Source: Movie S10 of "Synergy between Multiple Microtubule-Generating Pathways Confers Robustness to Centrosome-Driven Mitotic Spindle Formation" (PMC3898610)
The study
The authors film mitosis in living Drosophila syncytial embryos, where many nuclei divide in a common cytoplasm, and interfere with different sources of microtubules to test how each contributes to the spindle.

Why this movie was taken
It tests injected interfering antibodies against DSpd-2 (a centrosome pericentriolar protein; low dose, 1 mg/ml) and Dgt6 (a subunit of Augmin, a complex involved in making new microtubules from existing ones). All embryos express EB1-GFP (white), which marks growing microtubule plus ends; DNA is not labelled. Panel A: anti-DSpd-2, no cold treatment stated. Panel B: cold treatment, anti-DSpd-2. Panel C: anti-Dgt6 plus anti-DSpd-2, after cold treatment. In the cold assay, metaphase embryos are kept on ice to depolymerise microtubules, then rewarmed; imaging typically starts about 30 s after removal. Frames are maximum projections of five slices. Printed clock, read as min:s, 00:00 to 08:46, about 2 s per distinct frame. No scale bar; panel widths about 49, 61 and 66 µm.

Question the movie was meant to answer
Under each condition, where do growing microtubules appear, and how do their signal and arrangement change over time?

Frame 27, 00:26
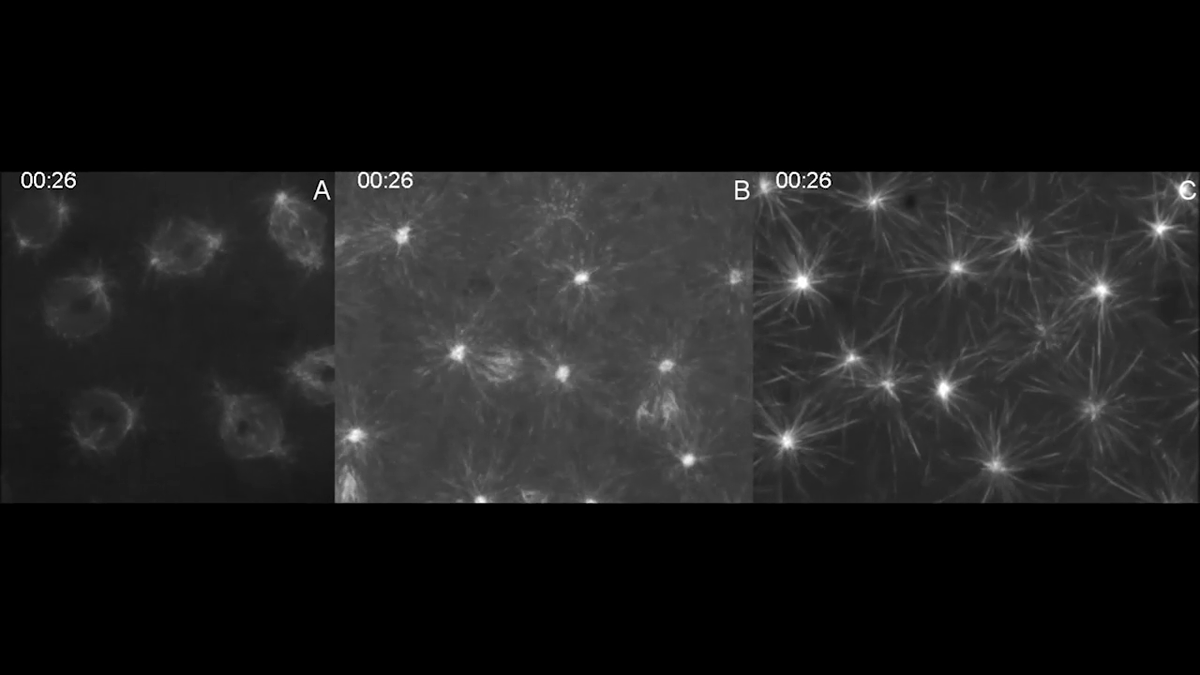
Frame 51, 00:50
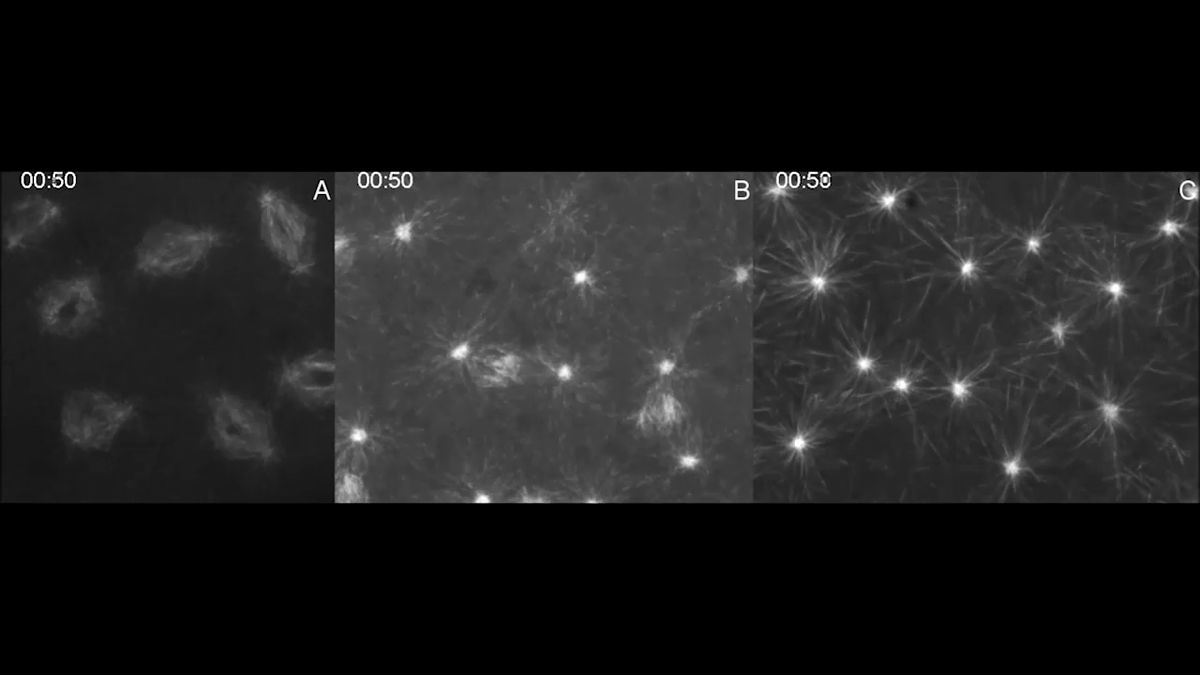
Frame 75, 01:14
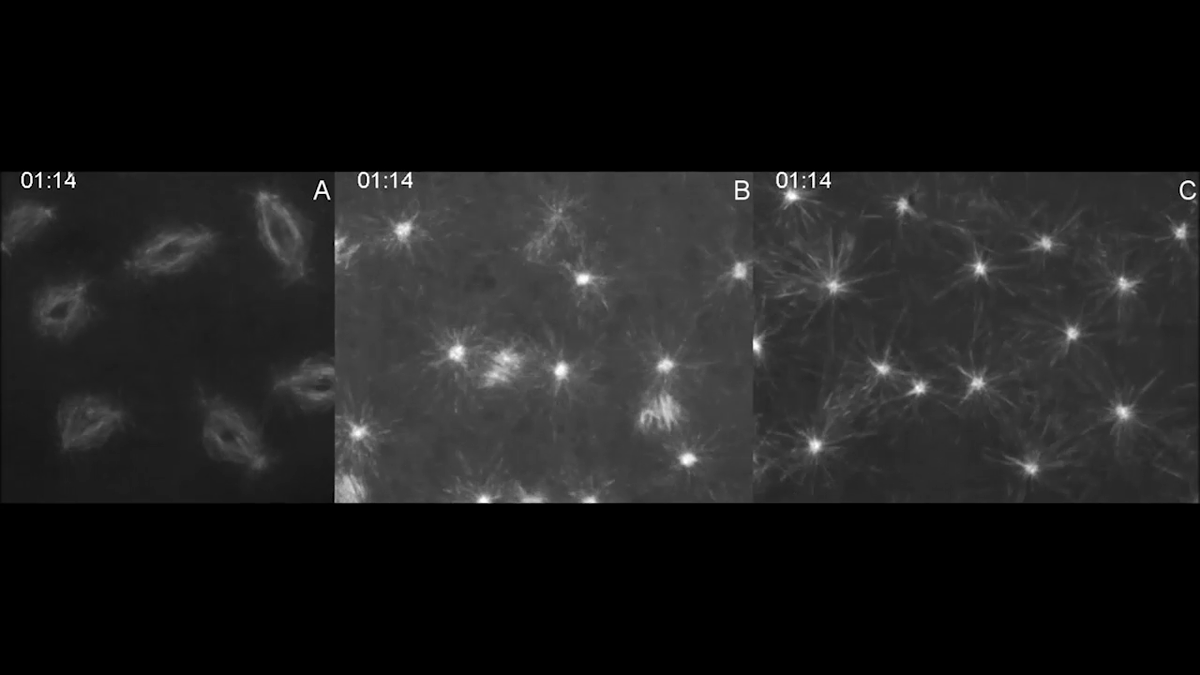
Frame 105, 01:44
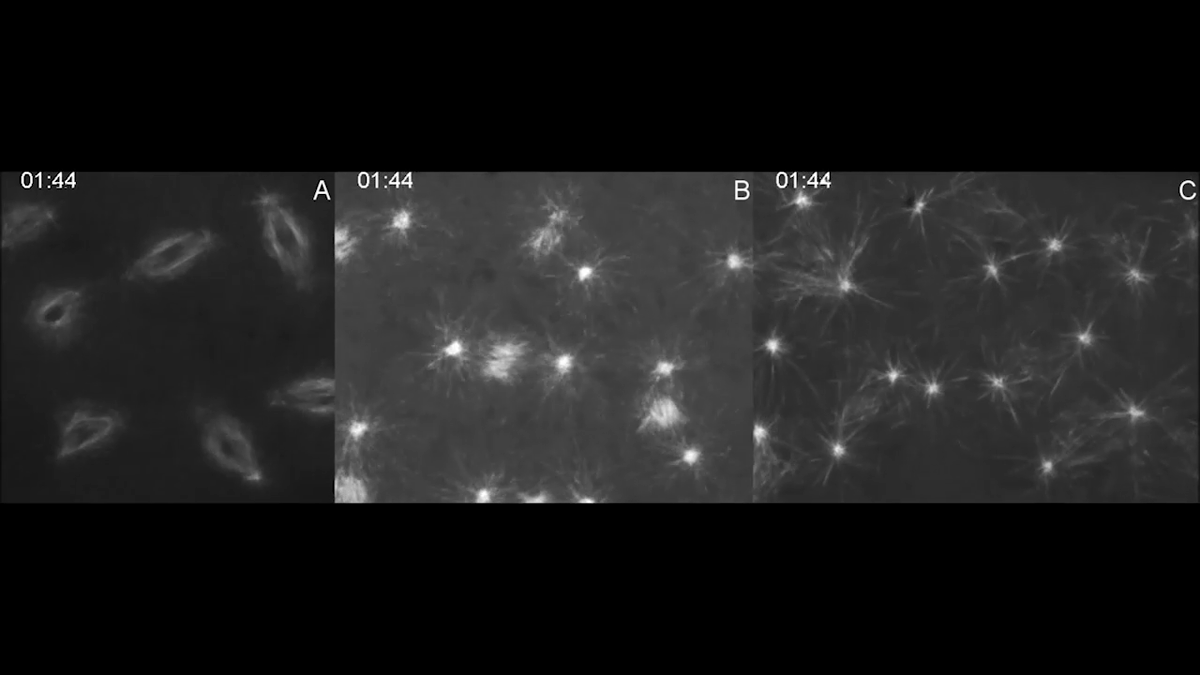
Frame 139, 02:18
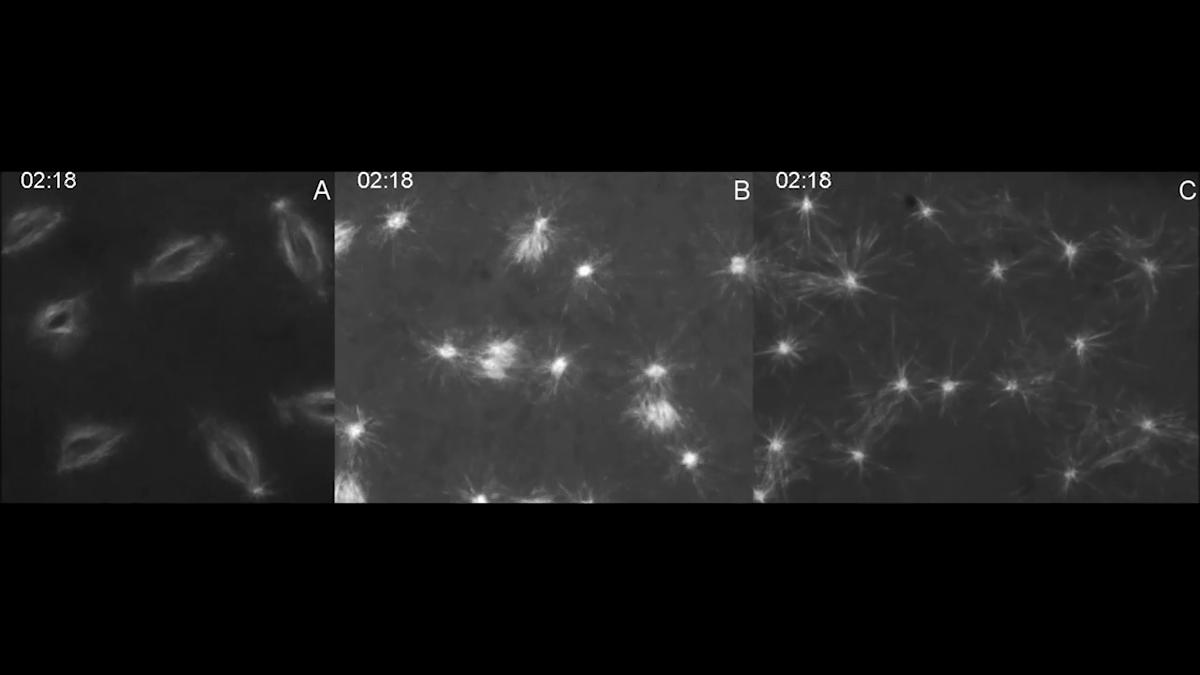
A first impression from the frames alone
Spindle loss in A follows roughly the same order across the field as nuclear filling did. Seen: between about 00:14 and 00:44, EB1 first fills the nuclei on the right (top-right, right-edge, lower-right), while the left and lower-left nuclei still look like rings. Later the lower-right spindle fades first (from about 05:00-05:34), the upper and lower-left ones follow (about 06:18-07:00), and the left-edge spindle fades last (about 07:56). The spread grows from roughly half a minute at entry to more than two minutes at loss. Established: mitotic entry and exit sweep through syncytial embryos as waves. Inference: spindle loss may be a cell-cycle-timed exit without chromosome separation, following a delayed and slowed copy of the entry wave, rather than random damage, bleaching or focus. The notes record the loss as out of step but do not connect it with entry order.

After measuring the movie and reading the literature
Failing spindles fade roughly in entry order
In one fly embryo injected with a centrosome-blocking antibody, nuclei on the right entered mitosis first and their spindles tended to fade first, but with five usable nuclei, one embryo and no DNA or cell-cycle label, neither chance nor the cause of the order can be settled.

The key test came out weak. Only five nuclei in one embryo can be scored for both entry and spindle loss, and their order matches with rho 0.60 to 0.80, p 0.18 to 0.07. A sixth spindle, cut by the panel edge, brings p to 0.051, 0.022 and 0.051. Tests of cause (DNA, Cyclin B, injection position, depth) cannot be run on this movie.

What is seen: mitosis starts on the right. Growing-microtubule signal half-fills the top-right nucleus at 18 s, then lower-right 28, top-centre 32, lower-left 40 and left 44, about 1.4 µm/s. Later the spindle bodies fade while poles remain. Half the signal is gone at 316 s (lower-right), 334 (top-right, top-centre), 350 (left) and 368 (lower-left). Top-right enters first of the five but does not fade first, and the last two swap with threshold. At 364-376 s all eight measured poles suddenly brighten, a likely focus or acquisition step that changes exactly those two late spindles.

Is it cell-cycle exit? The evidence is mixed. Against: none of four spindles keeps a midzone (middle down to 10-24%), whereas all five control spindles do (42-88%). The fade takes 52-166 s from 70 to 30%, against 8-18 s from 80 to 20% of flank signal in controls. In three of four spindles the decline begins by about 140 s. No daughter nuclei are visible. For: two of three spindles lengthen, to 17.9 and 14.8 µm, and in four of four the flanks empty somewhat faster than the middle, as in exit. I lean to run-down of under-supplied spindles (about 60%) over an abnormal exit (about 25%).

Why right before left? Entry time and position rank identically, so spindle age, antibody dose and depth cannot be separated. The source paper reports a local effect of another antibody, absent about 50 µm away.

The low-dose condition appears in none of the four other movies opened; the control's spread is too narrow to test order (rho 0.31, p 0.61). The paper does not report panel A's loss: Figure 7A stops at 180 s, its legend mentions only bipolar spindles, and Figure S2D covers 30 s. The nearest known paper shows metaphase and anaphase waves with identical speeds (PMC3813724). What is left as new is a loose, unproven order of fading in one embryo.

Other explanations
Why they fade:
1. Abnormal mitotic exit without segregation, timed by the entry wave (first reader), about 25%. For: 2 of 3 spindles elongate, flanks empty first in 4 of 4, loose rank match. Against: no retained midzone in 4 of 4, slow fade, no visible daughter nuclei. Published metaphase- and anaphase-onset waves run at identical speed, so broadening is not expected of a normal wave.
2. Imaging causes (bleaching, light damage, drift in depth), about 15%. For: jumps at 108-112 and 364-376 s; haze rises most on the left. Against: poles stay visible after bodies vanish; anti-Dgt6 spindles in another movie persist to about 6 min (judged by eye).
Why in this order (not separable here, may act together):
a. Spindle age: needs nuclei in which age and position differ; entry and position rank identically (1.0).
b. Antibody gradient: the paper reports Msd1-GFP loss near the anti-Dgt6 injection site but not about 50 µm away; ranked nuclei span about 35 µm. Injection position unknown.
c. Focus or depth: can explain the late left nucleus, not lower-right already leading at 340-360 s.
d. Chance: p 0.07-0.18 with five nuclei.

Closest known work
Nearest: PMC3813724 (passages opened). Metaphase and anaphase onsets cross the syncytial embryo as wavefronts with the same pattern and speed. Same: entry and a later event ordered along one axis. Different: unperturbed embryos, histone label, true anaphase, no broadening. Left as new: only a loose, unproven order of spindle fading in one low-dose anti-DSpd-2 embryo.
PMC3898610 (source, opened): gradual spindle collapse after double injection, and local loss of Msd1-GFP near an injection site; no order in panel A.
PMC6261614 (opened): a smaller antibody dose confines arrest to the injection site; another protein, and arrest before nuclear envelope breakdown.
PMC9910410 (opened): metaphase-like arrest in unfertilized eggs; not close.
PMC6706241 (abstract only): Cdk1 and anaphase timing; a lead only.

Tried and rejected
Disc signal including poles: unreliable for loss times; its half-times put top-right (342 s) after left (332 s), against the claim; replaced by a pole-free band. A check's spindle-body values before 150 s were invalid because pole positions were not tracked there; remeasured with tracks from 60 s in a check, which corrects my earlier "nearly all spindles" and gives 3 of 4. My earlier 68-166 s fade range omitted lower-left (52 s). My earlier "asters shrink" held for pole peaks from 240 to 510 s in 7 of 8 (left pole rose 24 to 30) and hid the rise at 364-376 s in 8 of 8. Top-left drifts out and is not ranked for loss; right-edge spindle is only a cropped stub. Panel sharpness test missed the later steps. The control band method does detect exit and midzone. Pole tracks are hand-placed.

